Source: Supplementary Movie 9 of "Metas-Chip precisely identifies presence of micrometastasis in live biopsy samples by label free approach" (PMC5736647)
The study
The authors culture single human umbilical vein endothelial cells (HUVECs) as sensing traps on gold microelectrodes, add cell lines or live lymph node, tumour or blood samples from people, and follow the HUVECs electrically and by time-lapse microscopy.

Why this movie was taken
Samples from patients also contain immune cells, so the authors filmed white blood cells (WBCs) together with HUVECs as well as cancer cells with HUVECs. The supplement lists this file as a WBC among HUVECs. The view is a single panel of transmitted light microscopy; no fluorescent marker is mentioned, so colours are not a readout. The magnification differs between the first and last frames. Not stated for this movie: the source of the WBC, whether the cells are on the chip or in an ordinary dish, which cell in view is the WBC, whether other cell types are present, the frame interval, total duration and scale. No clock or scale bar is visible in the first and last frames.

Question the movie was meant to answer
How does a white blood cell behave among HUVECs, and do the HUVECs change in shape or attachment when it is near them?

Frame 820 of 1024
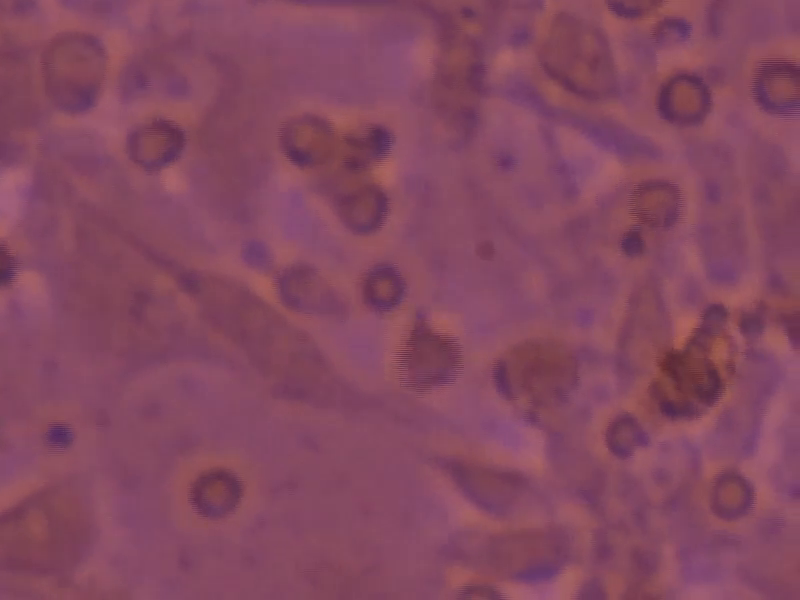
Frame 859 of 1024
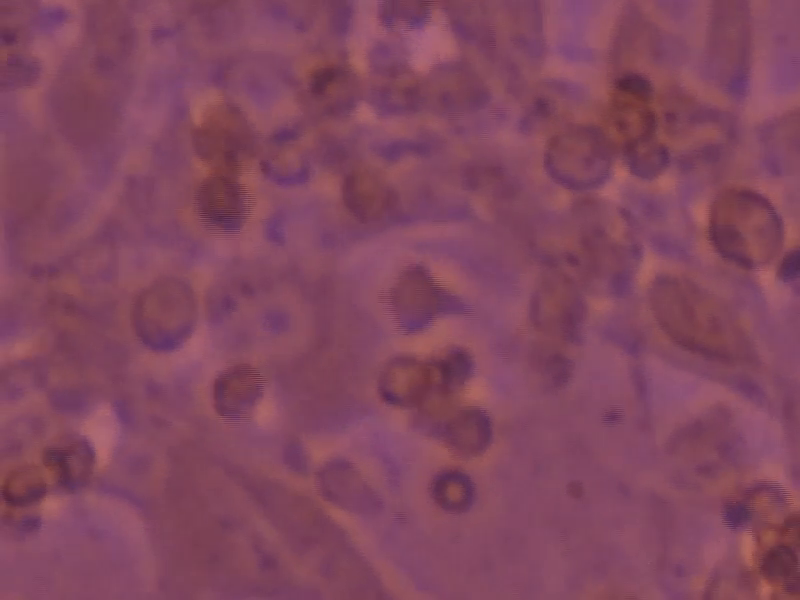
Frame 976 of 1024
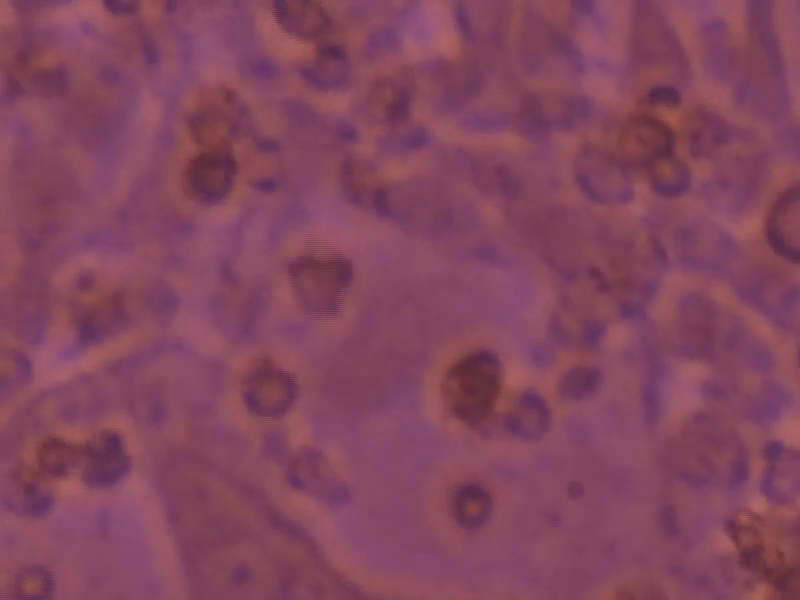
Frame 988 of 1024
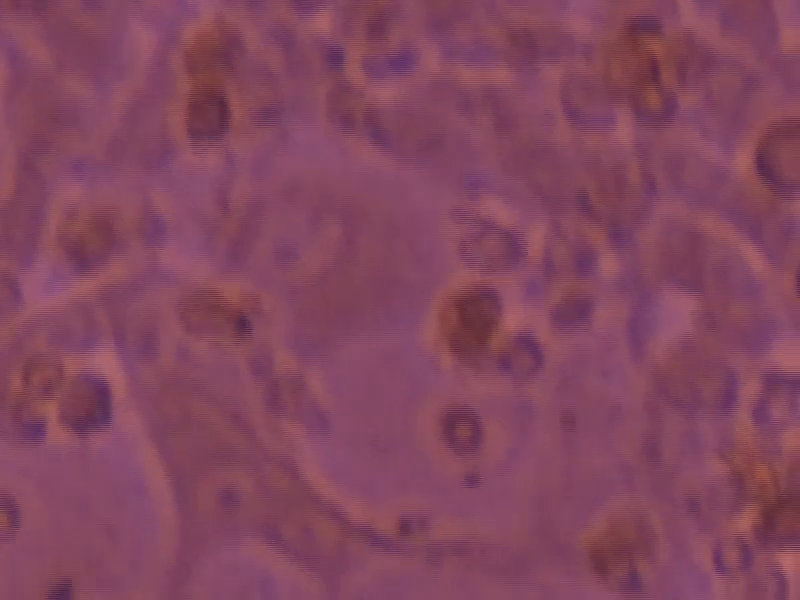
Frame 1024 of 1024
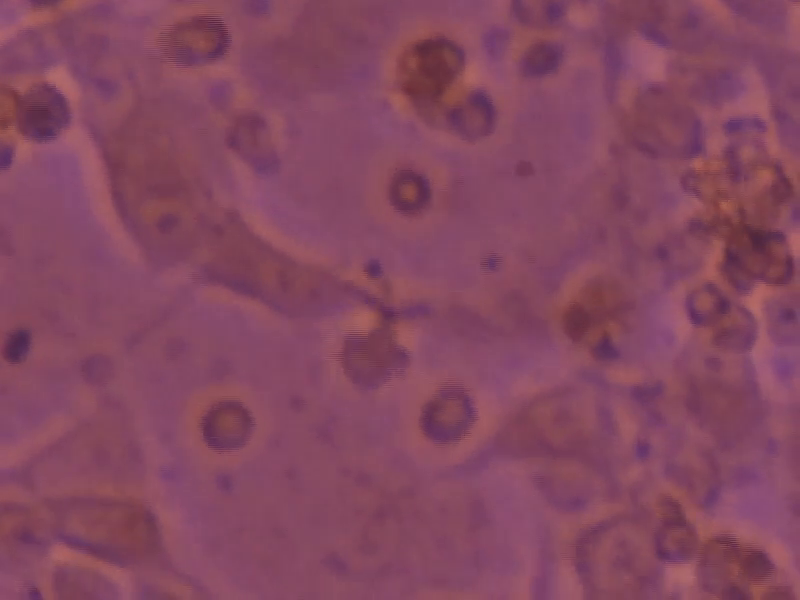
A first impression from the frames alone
An endothelial process is kinked where the WBC stays joined to it by a dark stalk. Seen: the process is a smooth curve at 994. At 1024 it is kinked exactly where a short dark stalk joins it to the WBC on the far side, with a dark body on the opposite side of the process. Tails also point back to previous contacts at about 785–791 and 843–847. Known: the leukocyte rear is retracted by RhoA and myosin (PMC3808352). Inference: an adherent uropod tows the endothelial process, so the WBC exerts local pulling force although the HUVEC stays attached. Small dark bodies at the spot could make part of the stalk.

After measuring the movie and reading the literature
White cell stays joined to endothelial cell arm
In one crossing in one movie, a white blood cell stays joined by a short neck to the thin arm of an endothelial cell while that arm straightens, but similar shape changes seem to occur without contact and the film ends too soon to show any pulling.

Two of the tests that the pulling claim needs came out against it or were uninformative, and a third cannot be run. The node on the endothelial arm does not follow the white cell: its offset is unrelated to neck length (r=0.20, p=0.68, six frames), and the steps agree in direction in 3 of 5 on each axis. A slender endothelial cell measured at 787-831, with no white cell joined to the tracked segment, also changed its bulge by about as much (shifts of -9.5 to +13.2 px), although tracking was poor in part of that window. The film ends before the white cell lets go, so recoil cannot be tested.

What is seen is one event. A white blood cell reaches the thin arm of a spindle-shaped endothelial cell at frames 1007-1009, lies on it at 1011 and is past it by 1013. In 6 of 6 decoded frames from then to the end, a short neck joins it to a dark node on the arm, and the cell is pear-shaped at 1019. The near part of the arm, measured against its own chord so that the scrolling of the film cancels, bulges 14.1 +/- 1.4 px in seven frames before and 6.1 +/- 1.5 px in six frames after; the change falls between 1011 and 1013. A smooth arc becomes two straighter pieces meeting at the node.

The kink itself is inconstant: a clear notch appears in 2 of 6 frames, and the node's mean offset is the same before and after (18.3 and 19.3 px). The near arm moves away from the white cell, and a lobe of the same endothelial cell vanishes at the same time. The dark body opposite is a particle with its own tail, in view from about 987, and a faint bump preceded contact.

Tails recur at 787-791 and 843-847 without an evident bend, so a bend accompanies 1 of 3 tails inspected. Movie 8 shows a similar neck without a bend; 0 of 3 other movies show a bent arm, two of them viewed coarsely.

The attachment is likely real (about 70%). That the white cell's tension bent the arm is untested and less likely than not (about 25%); self-reshaping is the main rival. The paper cites the movie for no disturbance of endothelial cells and does not describe the event; Fig. 6 does not show it. Stuck leukocyte tails on HUVECs are known, nearest PMC3634075. Only the isolated-arm geometry is left as new.

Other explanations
Endothelial cell reshapes by itself: 45%. For: the lower lobe of the same cell body disappears between 1009 and 1013 as the arm straightens away from the WBC, and a bulge shift of about the same size was measured without contact (rough tracking). Against: timing and vertex coincide with the crossing, in one event.
Debris forms part of the node: 40% as contributor, about 10% as the whole cause; can coexist with the others. For: particle and tail present before contact and joined to the node later. Against: the neck on the far side is continuous with the WBC and changes length with it.
Optical overlap of WBC halo and process: about 15%. For: low resolution, compression blocks, combing on moving cells, pre-existing bump. Against: the straightening is outside the halo and persists in 6 of 6 frames.
Scroll or registration artefact: below 5% for the straightening, since chord measures cancel translation.

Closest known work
Nearest: PMC3634075 (opened), human neutrophils on HUVECs; tails remain stuck on the endothelium when myosin II is blocked, VE-cadherin is displaced during crossing, and cited work places traction at the uropod. Same: a leukocyte rear stuck on HUVECs. Differs: activated monolayer and drug treatment; no slender isolated process. What is left as new is only the geometry, in one event.
PMC10431918 (opened): delayed uropod detachment and elongation in extravasating neutrophils; anchored at the basement membrane; cites Hyun 2012, which I did not open.
PMC13694715 (opened): elongated uropods tethered to endothelial cells in GPR84-deficient mice; in vivo, no endothelial bend in passages read.
PMC8039384 (opened): review of leukocyte pulling forces and endothelial mechanics.
PMC3808352 (opened): RhoA/myosin tail retraction in neutrophils; no endothelium.

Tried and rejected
Absolute node displacement: landmarks drift by different amounts across the field. WBC centroid by heavy smoothing: it jumped to a neighbouring round cell, so it was replaced by thresholding below the process from 1013. Bend angle from the path tracker at 1007-1013: it followed the WBC outline. Correlation with WBC y: p=0.06, n=6, not supported by stalk length. Earlier tails as replicates of the bend: tails seen, no evident bend. No-contact baseline: run at 787-831; frames before 795 and after about 813 are poorly tracked, so it is a rough bound, not a null distribution. Not done: baseline in Movie 6, where cells are much smaller in view.

